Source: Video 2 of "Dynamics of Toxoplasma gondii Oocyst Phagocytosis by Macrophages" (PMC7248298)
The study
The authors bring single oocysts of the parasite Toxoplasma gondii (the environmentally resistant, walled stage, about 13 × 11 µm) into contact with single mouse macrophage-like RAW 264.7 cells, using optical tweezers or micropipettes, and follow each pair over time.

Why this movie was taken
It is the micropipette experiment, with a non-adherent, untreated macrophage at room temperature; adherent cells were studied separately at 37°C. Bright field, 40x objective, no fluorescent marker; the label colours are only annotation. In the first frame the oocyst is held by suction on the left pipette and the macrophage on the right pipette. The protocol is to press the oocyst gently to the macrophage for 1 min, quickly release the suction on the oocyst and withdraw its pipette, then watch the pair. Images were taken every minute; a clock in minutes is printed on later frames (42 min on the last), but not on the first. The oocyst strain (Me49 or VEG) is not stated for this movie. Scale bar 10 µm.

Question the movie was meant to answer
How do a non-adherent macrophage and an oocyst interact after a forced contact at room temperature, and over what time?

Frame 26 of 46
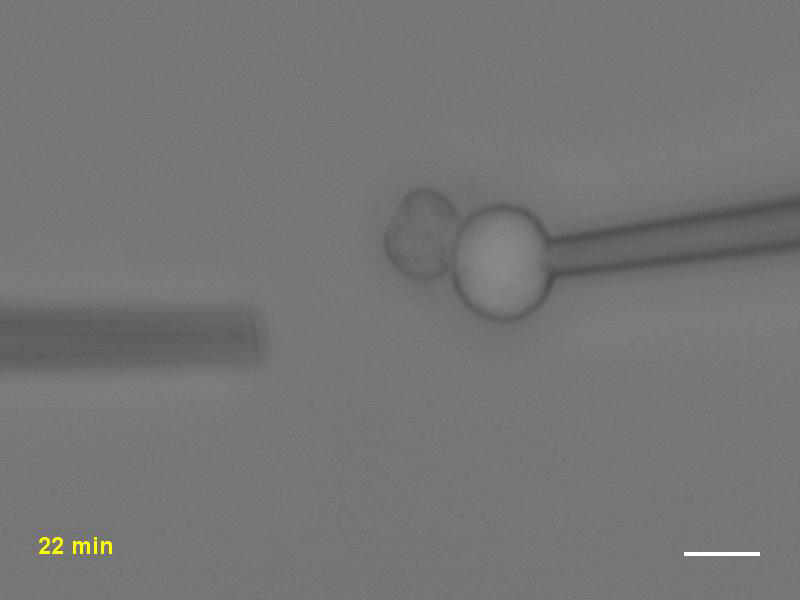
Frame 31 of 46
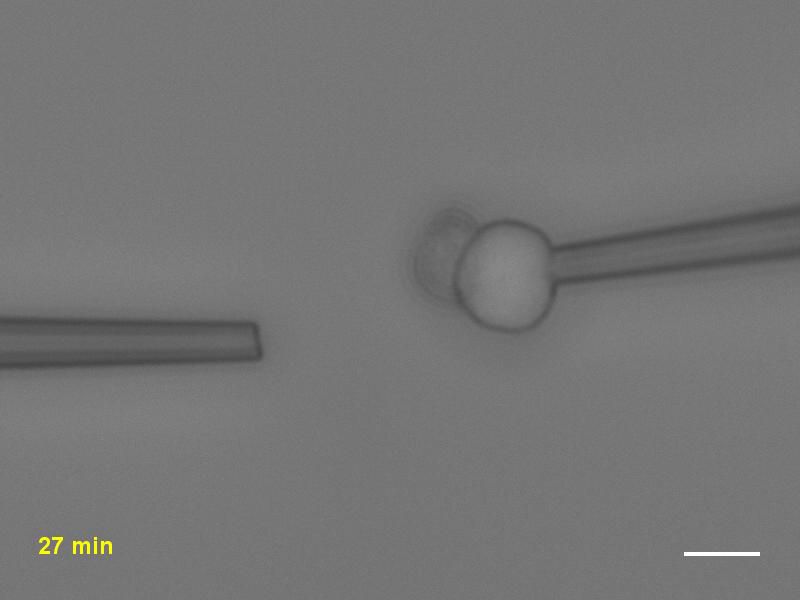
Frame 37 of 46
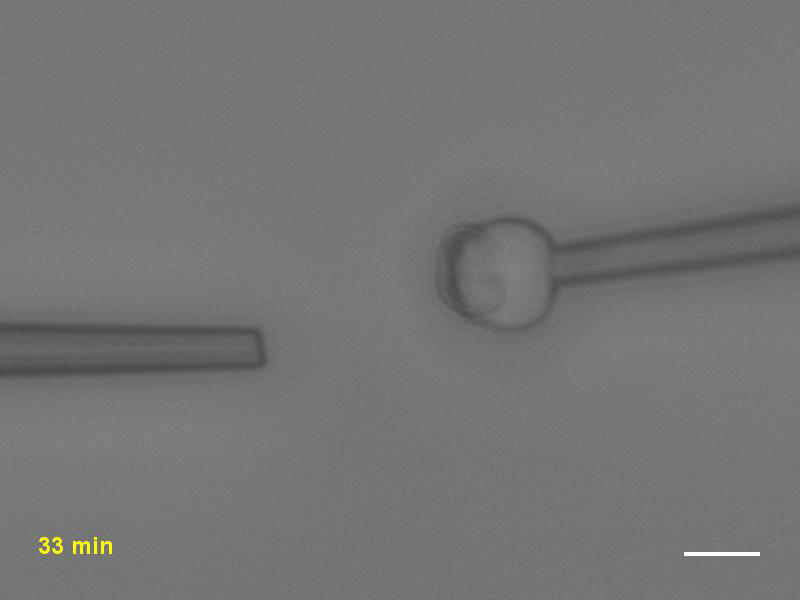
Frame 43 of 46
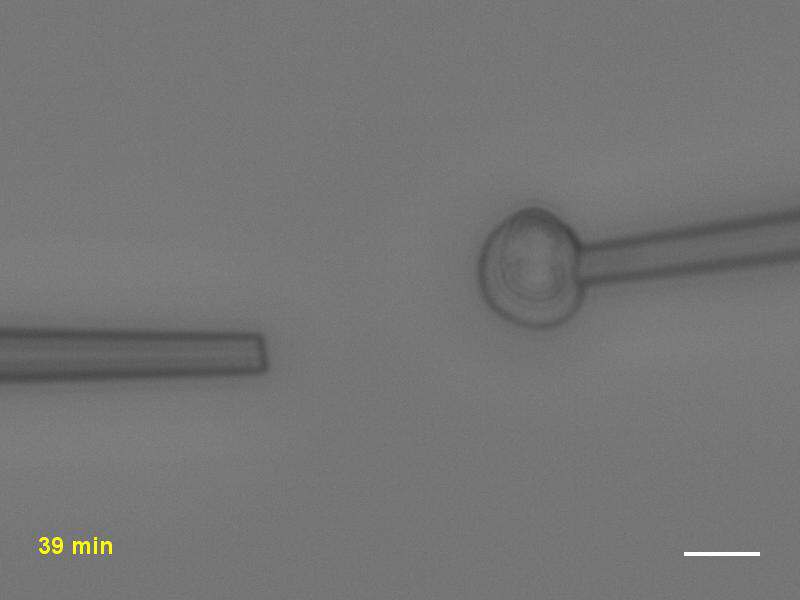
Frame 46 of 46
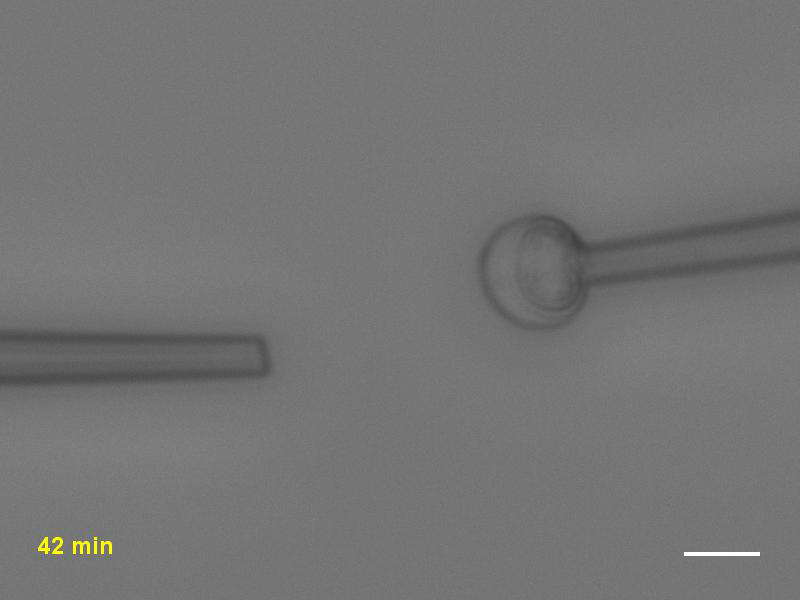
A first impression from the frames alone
The cell outline bulges wherever the oocyst lies, as if membrane were stretched over it. Seen: from about 29 to 36 min the cell is no longer a simple sphere. A nearly straight edge runs from the lower end of the oocyst to the base of the cell, and by 35 min one smooth dark contour encloses both. At 38-40 min that side is round again, and a dome rises over the oocyst's new position beside the pipette. By 42 min the dome has flattened. Inference: a travelling bulge with a straight bridging edge is what a tense cortex over a stiff body should produce, and it is better evidence for wrapping than the oocyst simply lying within the outline. It refines the earlier notes, which called the cell round. A rigid oocyst wall extending past the cell edge could imitate the dome, but less easily the straight edge and the rounding-up behind the oocyst.

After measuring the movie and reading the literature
Macrophage outline seems to drape over an oocyst
In the one filmed case, a macrophage taking in a Toxoplasma oocyst almost as large as itself changes outline wherever the oocyst lies, which fits a cell surface draped over a stiff body somewhat better than two rigid shapes overlapping in the picture.

What cannot be tested comes first: this is one cell in one movie, with no membrane dye, no z-stack and no force measurement, and the other movie ends before engulfment. So membrane coverage, closure and tension are inferred.

A macrophage held on a pipette takes in a Toxoplasma oocyst nearly as wide as itself. The first reader saw the cell outline change wherever the oocyst lay and read it as stretched membrane. The shape change is real; the reading is favoured, not proven.

At rest the cell is close to an ellipse of 15.5 x 14.4 um and the oocyst about 12.4 x 10.3 um. The lower-left edge flattens, its radius of curvature rising from 6-7 um to about 10 um at 30-31 min. Two unchanged ellipses cannot give that edge: in 4 of 4 frames (30-33 min) it runs 0.64-0.70 um outside their union, against 0.14-0.48 um when the real free oocyst is pasted over the real free cell. Using an earlier measured cell outline instead, two of three templates agree, but the frame 28 outline leaves only 0.30-0.51 um, close to the null. The upper notch shows no clear excess.

By 35 min one contour encloses both bodies. The side left behind then returns to the resting ellipse, while a dome rises over the oocyst beside the pipette, to 1.76 um at 40 min, falling to 0.82 um at 42 min. Its height equals the oocyst's own end and proves little. Its shoulder stands about 1 um outside the union in 2 of 2 frames, against a null of 0.36-0.59 um; moving the oocyst within plausible limits can bring this down to 0.34-0.40 um, though the typical value is 0.9 um.

The strongest contrary measurement is size. Even growth should enlarge the projected cell by about 25%; it grows 4%. The cell may deepen along the viewing axis or lose volume, or the oocyst may lie partly above or below it. The authors say they refocused to check internalisation.

The paper reports complete uptake at 36 min, with stills at 0, 30 and 42 min, centre distance and contact area; it does not describe the outline. Held neutrophils pulling in a target and rounding up are known. What remains new is a traced outline of one macrophage with a very large target: a modest detail of a known process.

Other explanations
1. Oocyst slides above or below an unchanged cell (projection only), about 0.18. For: 4% area growth; the old cell rim stays visible through the oocyst in frames 32-37; oocyst out of focus in frame 31; dome height equals the oocyst end; frame 28 cell template leaves little bridge. Against: ellipse and frame 30-31 tests, shoulder at the visible oocyst position, the authors' z check.
2. Partial cup without closure: a sub-case of draping, about 0.25 overall; the contour cannot test hidden faces.
3. Blur and tracer smoothing: explain 0.14-0.48 um of the bridge, 0.36-0.59 um of the shoulder, and most or all of the upper notch. Unlikely as the whole cause.
4. Cell shape change independent of the oocyst (suction, rolling), about 0.12: the edge already flattens slightly in frames 31-33 and the result varies with the template frame. Against: the dome follows the oocyst. (Rivals 1 and 4, with draping at 0.7, sum to 1.)

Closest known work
Nearest: PMC4466529 (opened in passages): pipette-held neutrophils engulfing Coccidioides; push-out, pull-in and cell-rounding phases with surface area and cortical tension. Same: a held phagocyte pulls a target in and rounds up. Differs: neutrophil, small endospores when uptake is complete. Left as new: only the traced outline of one macrophage with an oocyst nearly its own width, with a dome that moves with it.
PMC3029235 (opened in passages): model in which cortical tension and adhesion drive the target in and round the cell; 3.2 um targets, neutrophil.
PMC5027544 (opened in passages): same group and assay, 10 min; 1 of 9 oocysts fully and 3 of 9 partly internalised; no contour analysis in the passages read.
PMC7948798 (not opened, abstract): sinking phagocytosis and cups in 3D.
PMC2991294 (not opened, abstract): zipper model of cup shape.

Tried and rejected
First tracer jumped to inner edges; replaced. First union fit timed out after frame 37; redone. Frames 38-39 excluded (fringe). Single-ellipse fits in a check used the resting size and only show that one body is not enough. Free inner-oocyst fits in a check gave implausible sizes and are not used; a check constrained the size but axes hit their bounds and frames 41, 45, 46 missed part of the visible wall, so only the frame 43-44 shoulders are kept. A check added the shoulder null, the position sensitivity and measured-cell templates; the template test weakened the bridge claim. Dome height as proof of membrane: rejected. Frame differences show no repeated frames; view shifts near frames 1-3, 7-8 and 17-20 lie outside the window.

